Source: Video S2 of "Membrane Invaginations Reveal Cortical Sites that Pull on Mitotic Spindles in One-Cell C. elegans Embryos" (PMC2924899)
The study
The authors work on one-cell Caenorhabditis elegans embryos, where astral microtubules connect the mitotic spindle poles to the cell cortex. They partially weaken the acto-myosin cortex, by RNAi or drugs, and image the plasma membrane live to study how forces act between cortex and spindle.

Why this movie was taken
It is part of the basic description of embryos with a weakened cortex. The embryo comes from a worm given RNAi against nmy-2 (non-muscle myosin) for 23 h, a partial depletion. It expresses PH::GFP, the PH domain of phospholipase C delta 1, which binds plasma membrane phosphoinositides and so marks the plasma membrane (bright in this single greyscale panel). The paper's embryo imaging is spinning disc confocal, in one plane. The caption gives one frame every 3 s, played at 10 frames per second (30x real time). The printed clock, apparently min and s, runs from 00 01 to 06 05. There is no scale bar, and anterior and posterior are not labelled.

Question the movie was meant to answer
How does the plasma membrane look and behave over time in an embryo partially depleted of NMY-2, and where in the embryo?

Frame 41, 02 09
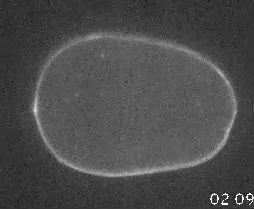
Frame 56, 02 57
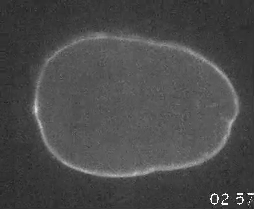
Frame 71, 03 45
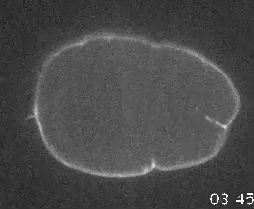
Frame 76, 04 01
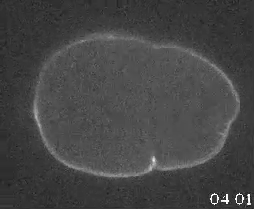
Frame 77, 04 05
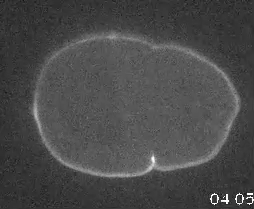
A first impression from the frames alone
One membrane tubule is held for about 40 s at nearly constant length, with its inner end nearly fixed in space. Seen: after a first stalk at 03 00 that fades, the PH::GFP tubule regrows from 03 10 and is still about 6 µm long at 03 45-03 49 (assuming a 50 µm embryo). Its visible inner end stays 8-9 µm from the narrower tip while its base shifts. Known: dynein-microtubule pulls at the cortex are usually thought to last seconds, and a membrane tether retracts when unloaded. Inference: something held this tubule. It could be a stalled motor, a microtubule bundle, tether capture near the spindle pole, or actin coating the tube. The constant length suggests force balance or anchoring rather than continuous transport. The short projections at 03 58-04 01, on the same flank, last only seconds, so two lifetime classes may exist.

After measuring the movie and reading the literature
One pulled membrane tube lasts unusually long
In one worm embryo with a weakened cortex, one thin inward membrane tube (or a quick relay of tubes from one notch) stayed visible for about 35 seconds at a roughly steady 5 to 6 micrometres, pointing roughly at a faint dot that is probably the spindle pole, whereas the authors report a mean tube lifetime of 2.5 seconds and a maximum of 25 seconds.

What cannot be tested comes first: this is one event in one embryo, one plane, one membrane marker, 3.2 s steps. No microtubule, motor or actin was imaged, and no second movie shows a hold this long (0 of 2; one partial, cut at 15 s by a drug splice).

When the actomyosin cortex of the one-cell embryo is weakened, forces that normally pull on the spindle pull thin membrane tubes into the cell. The first reader noticed one that seemed to stay. It is there: on a fixed line through the shaft, signal is at least 6 SD above cytoplasm in 12 of 12 frames, 62-73, about 35 s, while a mirrored line stays below 2.3 SD. Visible length is 4.8-6.4 µm through frame 72, and the inner end wanders within about 1.5 µm while the base shifts by a similar amount. It is then lost within about two frames.

Why might it stop there? Averaged frames show a faint persistent spot at the posterior end, 5.9-11.6 SD from frame 51 on, above matched cytoplasm windows. It is probably the spindle pole, because the paper shows PH::GFP on centrosomes. The shaft points within 0.7 µm of it in frames 62-68 and ends 1.5-2.9 µm short, but then drifts to as much as 1.4 µm off. I infer that the tube ran in along an astral microtubule and was held near the aster centre as the furrow began. That needs no special anchor, but it does not separate stall, anchor and coat.

Two rivals stay open. At frames 65-69 the base jumps, the flank blurs, the shaft doubles in brightness and slides sideways, so two tubes may have followed each other, of about 13 and 22 s, both inside the published range; the shaft itself does not jump at 65-66. A tilted fold is also possible: the shaft is at most about 0.6 as bright as the established furrow, but the furrow's first stub was no brighter.

The source paper gives lifetimes with mean 2.5 s and maximum 25 s, plots plateaus of roughly 5-10 s, has a lifetime outlier near 25 s, and shows tubes ending near the pole or at the aster. Outside it, an ascidian membrane invagination associates with a centriole under tension. What remains is one apparent hold beyond 25 s.

Verdict: a confirmed sighting of a known structure with an unusually long apparent lifetime; mechanism open; two lifetime classes unsupported.

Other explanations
1. Relay of two or more tubes from one notch, about 20%. For: base jump and blurred lower flank at 65-67, brightness 33 to 64 between frames 64 and 68, shaft sliding sideways 1.6-2.9 px per frame at 67-69, notch present before and after. Split at 65/66 gives about 13 s and 22 s, both inside the published 25 s. Against: 12 of 12 frames have shaft; shaft steps at 64-67 are only 0.1-1.6 px. A swap within one 3.2 s interval cannot be excluded.
2. Sheet-like fold or ruffle cut in section, about 12%. For: broad notch, flank dented over 20 frames, tilted neighbouring membrane, early furrow stub equally dim; PMC6214656 separates static ruffles from dynamic invaginations. Against: at most about 0.6 of the established furrow's brightness, sudden loss, points toward the spot.
3. Focus or display artefact, under 3%: mirror axis flat, cell top and bottom edges stable to about 1 px.
4. Actin or myosin coat, or a specific anchor, about 5%, untested. Fig S1A shows NMY-2 along one long pfn-1(RNAi) invagination.
A tail outside the anterior pole in frames 60-72 almost coincides; whole-cell shape change at cytokinesis onset may contribute to the notch.

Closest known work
PMC2924899 (source, opened): same tubes, strain and treatment, short plateaus plotted, and a tube reaching the aster shown in Fig S5A. Left as new: one apparent hold longer than its stated 25 s maximum, at cytokinesis onset.
PMC6214656 (opened in passages): transient PH::GFP invaginations in anaphase as a readout of pulling; larger static structures called ruffles; counting stops at telophase onset. No lifetimes in the passages read.
PMC4978527 (opened in passages): ascidian epidermal cells have a microtubule-dependent membrane invagination that associates with a centriole under tension, and cites the worm invaginations. Same idea of a tube tethered at the centrosome; organism and interphase timing differ.
PMC5552355 and PMC5053539 (opened, no match for "invagination").

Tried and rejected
Duplicate frames (none). Focus shift (outline stable). Full double-membrane sheet (dimmer than the established furrow, a check, but not dimmer than the furrow's first stub). A check brightness mis-sampled furrow and bottom cortex; replaced by a check. A check spot controls were contaminated by other structures and its aim used a fixed spot taken from frames 69-73; replaced by a check, which strengthened the spot and weakened the late aim. Two lifetime classes: one event, not testable at 3.2 s sampling.

